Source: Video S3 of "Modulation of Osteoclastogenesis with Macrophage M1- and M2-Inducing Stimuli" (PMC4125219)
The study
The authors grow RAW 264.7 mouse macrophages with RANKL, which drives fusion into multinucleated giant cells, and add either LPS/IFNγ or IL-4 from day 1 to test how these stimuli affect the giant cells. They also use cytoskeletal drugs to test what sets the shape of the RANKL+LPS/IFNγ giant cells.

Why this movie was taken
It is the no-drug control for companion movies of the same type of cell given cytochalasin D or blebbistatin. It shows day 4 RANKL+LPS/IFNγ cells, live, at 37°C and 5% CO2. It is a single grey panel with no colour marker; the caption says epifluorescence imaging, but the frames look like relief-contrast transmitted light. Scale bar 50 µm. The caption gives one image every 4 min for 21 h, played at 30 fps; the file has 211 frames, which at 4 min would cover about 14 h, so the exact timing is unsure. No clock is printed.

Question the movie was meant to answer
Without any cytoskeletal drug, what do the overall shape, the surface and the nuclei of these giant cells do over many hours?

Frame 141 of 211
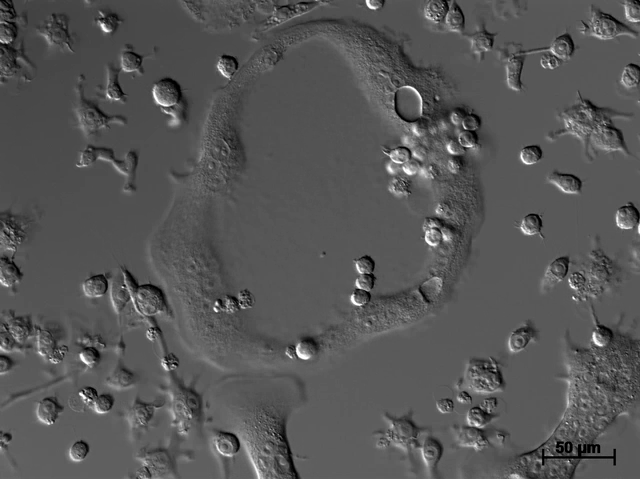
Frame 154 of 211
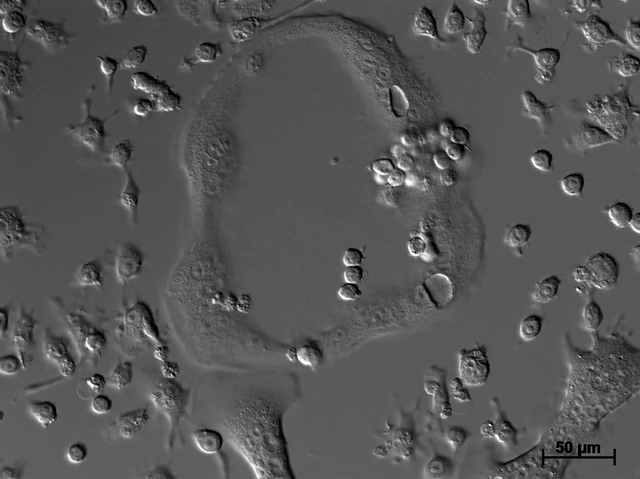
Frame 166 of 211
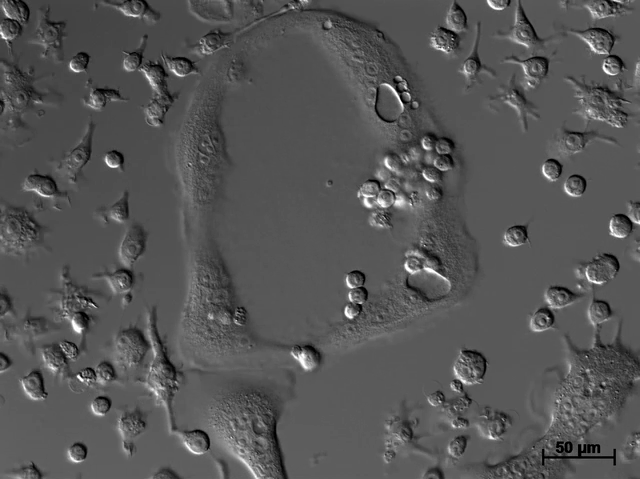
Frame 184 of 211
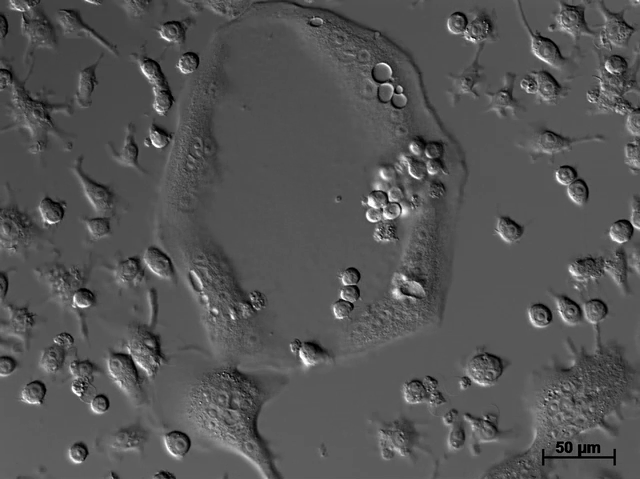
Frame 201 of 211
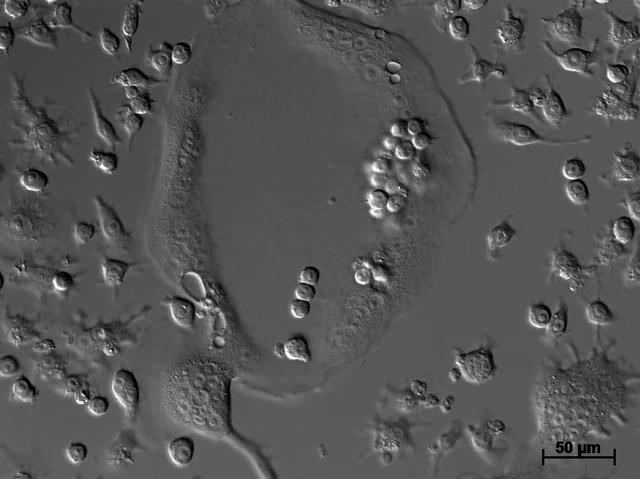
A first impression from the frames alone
Slow filling and abrupt collapse repeat like a relaxation cycle. The upper compartment is about 20-25 µm across until frame 145, becomes a crumpled 10-15 µm outline at frame 146, refills over many frames and crumples again at frame 167. The lower one shrinks at 168, refills to 181, collapses within an interval, refills again to 193 and is gone by 197. The asymmetry and crumpled remnant suggest fluid discharge past a threshold, by inference. Macropinocytosis could supply fluid in macrophages, but no tracer shows the source or the exit. Two distant compartments emptied one interval apart once; other collapses were unshared.

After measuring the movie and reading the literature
Giant macrophage vacuoles fill slowly, empty abruptly
In one untreated giant cell made of fused mouse macrophages, two clear, fluid-looking compartments up to about 25 µm wide swelled over many frames and crumpled within one to two frames, several times, and in the best-followed case the crumpled remnant swelled again.

What cannot be tested comes first: there is no depth information, tracer or membrane marker, so fluid exit, a pore, the trigger and the fluid source are inference.

What is seen is clear. In one untreated giant cell, compartments lie in the thick rim among the nuclei. The upper one forms when two smaller vacuoles merge, grows to about 330 µm2 by frame 145, and one frame later is a wrinkled outline at the same place. That outline rounds up and reaches about 300 µm2 by frame 166, then crumples over two frames. A lower compartment, some 130 µm away, falls at 122-124, 167-168 and 181-183. That makes five clear falls at two sites; three others are weaker, and one late event does not stand out from local motion. Only one refill was followed cleanly to the former size. Focus is flat and no frame is spliced.

Several parts of the first reading fail. The behaviour begins before frame 145. The late event on the opposite flank is fusion. Near-simultaneous emptying is expected by chance about a third of the time. Peak sizes of the lower site vary almost twofold, so size alone sets no threshold.

The companions both help and limit. In cytochalasin D one compartment grows from 124 to 698 µm2 in 160 minutes, then collapses within about 8 minutes, and a second falls within two 4-minute samples. Actin-driven squeezing is therefore probably not required. But neither is shown to refill; a pre-existing neighbour grows instead. In blebbistatin one compartment shrinks gradually and regrows, which is cycling without abruptness. One compartment cannot establish a role for myosin.

I favour a fluid vacuole or deep membrane invagination that opens briefly and can reseal. Interiors are optically thin, small ones are spherical, they fuse, and limp membrane remains. Through-cell holes and blisters beneath the cell remain open; interior texture leans against holes in the main movie but hardly in cytochalasin D.

The paper names vacuole-like structures and shows them only fixed (Figures 1, 2, 6, 7, 8). The nearest opened work is on acinar endocytic vacuoles and Schlemm's canal giant vacuoles; the Dictyostelium contractile vacuole is closest in behaviour but known here only from an abstract. What is left as new is repeated filling and abrupt collapse in this one type of macrophage giant cell: a small, clear case without a proven mechanism.

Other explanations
(1) Through-cell holes that widen slowly and shut quickly (about 0.17). For: large ones are flat-floored and look like bare substrate; the largest cytochalasin D interior is nearly as smooth as thin lamella (0.7-1.4 against 0.6); dark unstained gaps occur in fixed cells in Figure 7. Against: small ones are lens-shaded spheres that fuse; main-movie interiors are rougher than lamella (1.7-6.6 against 0.35-1.0), though rim blur may add to this; a bounded crumpled outline remains and swells again; closure is fast with cytochalasin D. (2) Blisters between cell underside and glass, leaking and refilling (about 0.16). Not separable without z-data. (3) Rupture into cytosol, or fission to small vesicles (about 0.1). For: spheres lie beside the upper site. Against: they are there by 160, before the 166 collapse, and none of matching area appears at 146. (4) Focus or drift (under 0.02): neighbours stay sharp, focus flat.

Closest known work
Nearest opened: PMC6023832 (passages and abstract): giant endocytic vacuoles in pancreatic acinar cells fuse with the plasma membrane and release contents, or rupture inside. Same: abrupt loss of a large fluid vacuole. Differs: stimulated acinar cells; no refilling seen in the passages read. PMC9944300 (opened, passages): Schlemm's canal giant vacuoles as inverse blebs that grow, compete and may collapse by an apical pore. Differs: imposed pressure, and its model has collapse slower than growth, opposite to here. PMC11542918 (opened, part): actin disruption drives growth and fusion into one giant vacuole, but in detached secretory-type epithelial cells; no collapse in what I read. Not opened, abstracts only: PMC7262877 (Dictyostelium contractile vacuoles), the closest dynamic analogue; PMC9203271 (macrophage macropinosomes shrink by ion exit); PMC11599563 (osmotic vacuolation). Left as new: repeated fill and abrupt collapse in a RANKL+LPS/IFNγ macrophage giant cell, with one followed refill. Search covered open titles and abstracts only.

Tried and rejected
Threshold tracking of the lower compartment leaked and was replaced by watershed. First interior-texture boxes touched the rim and were replaced by eroded and central discs; not decisive. Shared trigger: rejected at chance P about 0.36. Fixed size threshold: rejected. Opposite-flank collapse near 202: rejected, fusion. My earlier statement that blebbistatin vacuoles show no shrinkage was too narrow: later frames show gradual shrinkage and one regrowth. Large central flat patches in cytochalasin D are part of the indented centre and were not counted.

